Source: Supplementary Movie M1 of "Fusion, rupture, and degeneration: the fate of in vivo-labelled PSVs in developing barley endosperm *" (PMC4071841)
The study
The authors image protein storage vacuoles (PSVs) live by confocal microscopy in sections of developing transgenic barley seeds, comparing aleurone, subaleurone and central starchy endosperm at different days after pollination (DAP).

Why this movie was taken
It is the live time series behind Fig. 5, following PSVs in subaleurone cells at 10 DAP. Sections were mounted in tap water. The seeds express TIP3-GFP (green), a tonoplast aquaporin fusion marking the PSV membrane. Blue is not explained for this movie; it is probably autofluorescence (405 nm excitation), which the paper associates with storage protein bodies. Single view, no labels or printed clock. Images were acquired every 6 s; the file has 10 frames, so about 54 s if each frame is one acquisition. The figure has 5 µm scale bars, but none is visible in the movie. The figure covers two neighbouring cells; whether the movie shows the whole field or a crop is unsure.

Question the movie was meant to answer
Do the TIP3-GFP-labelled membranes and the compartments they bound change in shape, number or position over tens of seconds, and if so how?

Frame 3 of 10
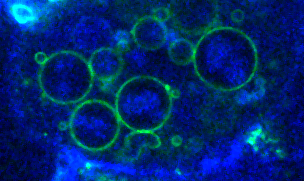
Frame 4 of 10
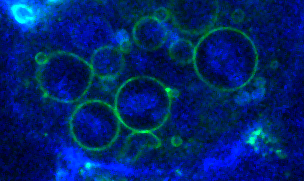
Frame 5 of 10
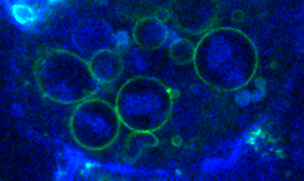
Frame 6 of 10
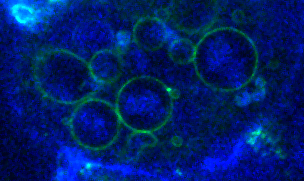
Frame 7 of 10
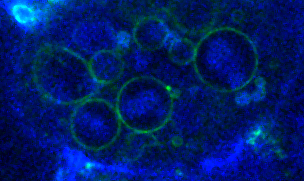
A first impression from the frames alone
One taut PSV goes slack and moulds around its still-round partner about 24 s before the septum between them disappears. Seen: the left PSV is round in frames 1-3, flattens and forms a corner in frame 4, then turns concave around the neighbour in frames 5-7 with a membrane still between them. The neighbour stays round and bulges into it, and the other three large PSVs stay round. Established: a membrane under tension rounds up, and where two compartments press together the interface bulges into the one at lower pressure. Inference: the left PSV lost turgor or gained spare membrane first, and the softening enlarged the contact and may have permitted fusion. The slackening would then be a preparatory step rather than a result of merger. Laser injury, cutting of the section, or a depth shift of one PSV are alternatives.

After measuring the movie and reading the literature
A storage vacuole deforms before visibly fusing
In the one fusion visible in this movie of a living barley seed cell, a round storage vacuole lost its round shape, widened in the imaged plane and pressed around a smaller neighbour about 24 seconds before the membrane between them disappeared, and the movie cannot show why.

What cannot be tested comes first: the movie has one plane, one fusion and no other movies, so volume, tension, cause and repeatability are all unmeasured.

Protein storage vacuoles are fluid-filled bags, and a bag whose membrane is tight is round. The first reader saw one such vacuole in a barley subaleurone cell go slack around a smaller, round neighbour before they merged. The pixels confirm this shape change. Of four large vacuoles tracked, one deforms before frame 8, and it is the one that merges. Its departure from a circle is 1.2-1.4% in frames 1-3, 4.3% in frame 4 and 9-11% in frames 5-7; the other three stay at 0.5-1.6%. A membrane still separates the partners in frame 7 and is gone in frame 8. The left outline looks concave by eye, but its smoothed curvature only flattens.

The explanation offered is weaker. A vacuole that only lost volume should look smaller. This one is 5% smaller in frame 4, then about 26% larger than in frame 3 by frame 7. Its upper-left wall broadens, as a wall does when it leans out of the plane. The change is probably three-dimensional.

Membrane fragments appear inside it in frames 5-7, while the septum is intact. With the wall well excluded there are none in 21 control measurements. An attached vesicle is gone from frame 5. I infer that the vacuole may have been merging with small compartments, which would leave spare membrane; a vesicle of that size would be enough by geometry. Several measurements speak against this. The vesicle is still a ring in frame 4. A vesicle on another vacuole fades and returns with no shape change. The bright patch that seemed to vanish at frame 4 rebounds after bleach correction. Membranes inside these vacuoles are common in the paper's Fig. 4. I put this explanation at about 35%, little above movement or squeezing in depth.

Slackness is also not enough for merger: a kidney-shaped compartment stays non-round without visibly merging, and the slack product touches two round vacuoles for three frames without fusing with them.

Fig. 5a' of the source paper shows the deformed vacuole at 6 s and 12 s, but the passages read describe only fusion, with vesicles afterwards. By eye the figure skips frames 6 and 7, so the lead is 12 s by its labels and 24 s at 6 s per movie frame. Barley aleurone vacuoles that become ellipsoid and fuse are known, and tension slows fusion in model membranes.

What remains new is an order of events in one case. Fast volume stacks, in isotonic medium and lower light, with counts of slackening that does and does not end in fusion, would decide.

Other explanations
1) Depth shift, tilt or squeeze of the left PSV by its neighbours (about 30%). For: NW wall blurs to 11-12 px and dims, section widens, blue lumen signal falls more than in controls; packed, non-round PSVs appear in Fig. 4A, B at the same age. Against: a tilted or sunken sphere still has a round section, so real deformation is needed; three other PSVs stay put and round.
2) Pressure or volume loss first, as the first reader proposed (about 15%). For: section 5% smaller in frame 4; neighbour stays round and presses in. Against: section larger than at the start from frame 5. A flattened, deflated PSV could also look wider, so not excluded.
3) Pore to the neighbour already open out of plane (about 10%). For: neighbour blue lumen 140+-7 to 116+-7 at frame 4, though its protein body may have moved. Against: septum continuous in plane, neighbour radius unchanged, lumens still differ in brightness.
4) Injury by light, cutting or tap water as direct cause (about 10%). For: tap-water mount, 405/488 nm, bleaching, PSVs collapsing in the neighbouring cell within 1 min (Fig. 5b'). Against: three equally exposed PSVs stay round; authors report aleurone unaffected in over 20 experiments.
Against slackness being enough for merger: the kidney-shaped compartment under the central PSV is non-round from frame 1 and does not visibly merge with it; the slack merged vacuole touches two round PSVs in frames 8-10 without merging.

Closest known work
Nearest: PMC4071841 (opened), the same event reported as fusion. Left as new: the order and the numbers, namely that one partner only deforms and widens, with a septum still in plane, before merger (1 event).
PMC4844346 (opened): TIP3-GFP PSVs in germinating barley aleurone become ellipsoid and two fuse over 16 min; other tissue and stage, no statement in the passages read on which partner deforms first.
PMC5259747 (opened): rice aleurone vacuoles merge by membrane fusion or by small vacuoles embedding in a large one, from still images; elongation described after fusion.
PMC7615193 (opened): in model membranes, tension slows lipid mixing six-fold; makes 'softening permits fusion' plausible, not plant vacuoles.
PMC6299085 (opened): yeast vacuole fusion releases a membrane fragment into the lumen; a parallel to the fragments, which here precede loss of this septum.
PMC8433588 (opened, one passage matched): droplets deform the tonoplast of Arabidopsis PSVs; needs spare membrane; not fusion.
PMC10659295 (opened, no passage matched tension or area): guard-cell vacuole fusion.
PMC7820182, PMC1190192: abstracts only.

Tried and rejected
First script failed on an import, redone. Dropped after checking: 'the patch beside it vanishes at frame 4' (bleach-corrected signal rebounds), and vesicle disappearance as proof of fusion (a vesicle on the lower PSV comes and goes). Total membrane GFP not used: shared contacts and the tilted wall double-count. Circle fits to the septum alone unstable, R 10-20 px. Neighbour lumen brightness as a mixing test inconclusive. Drift, repeated frames and general focus loss rejected.

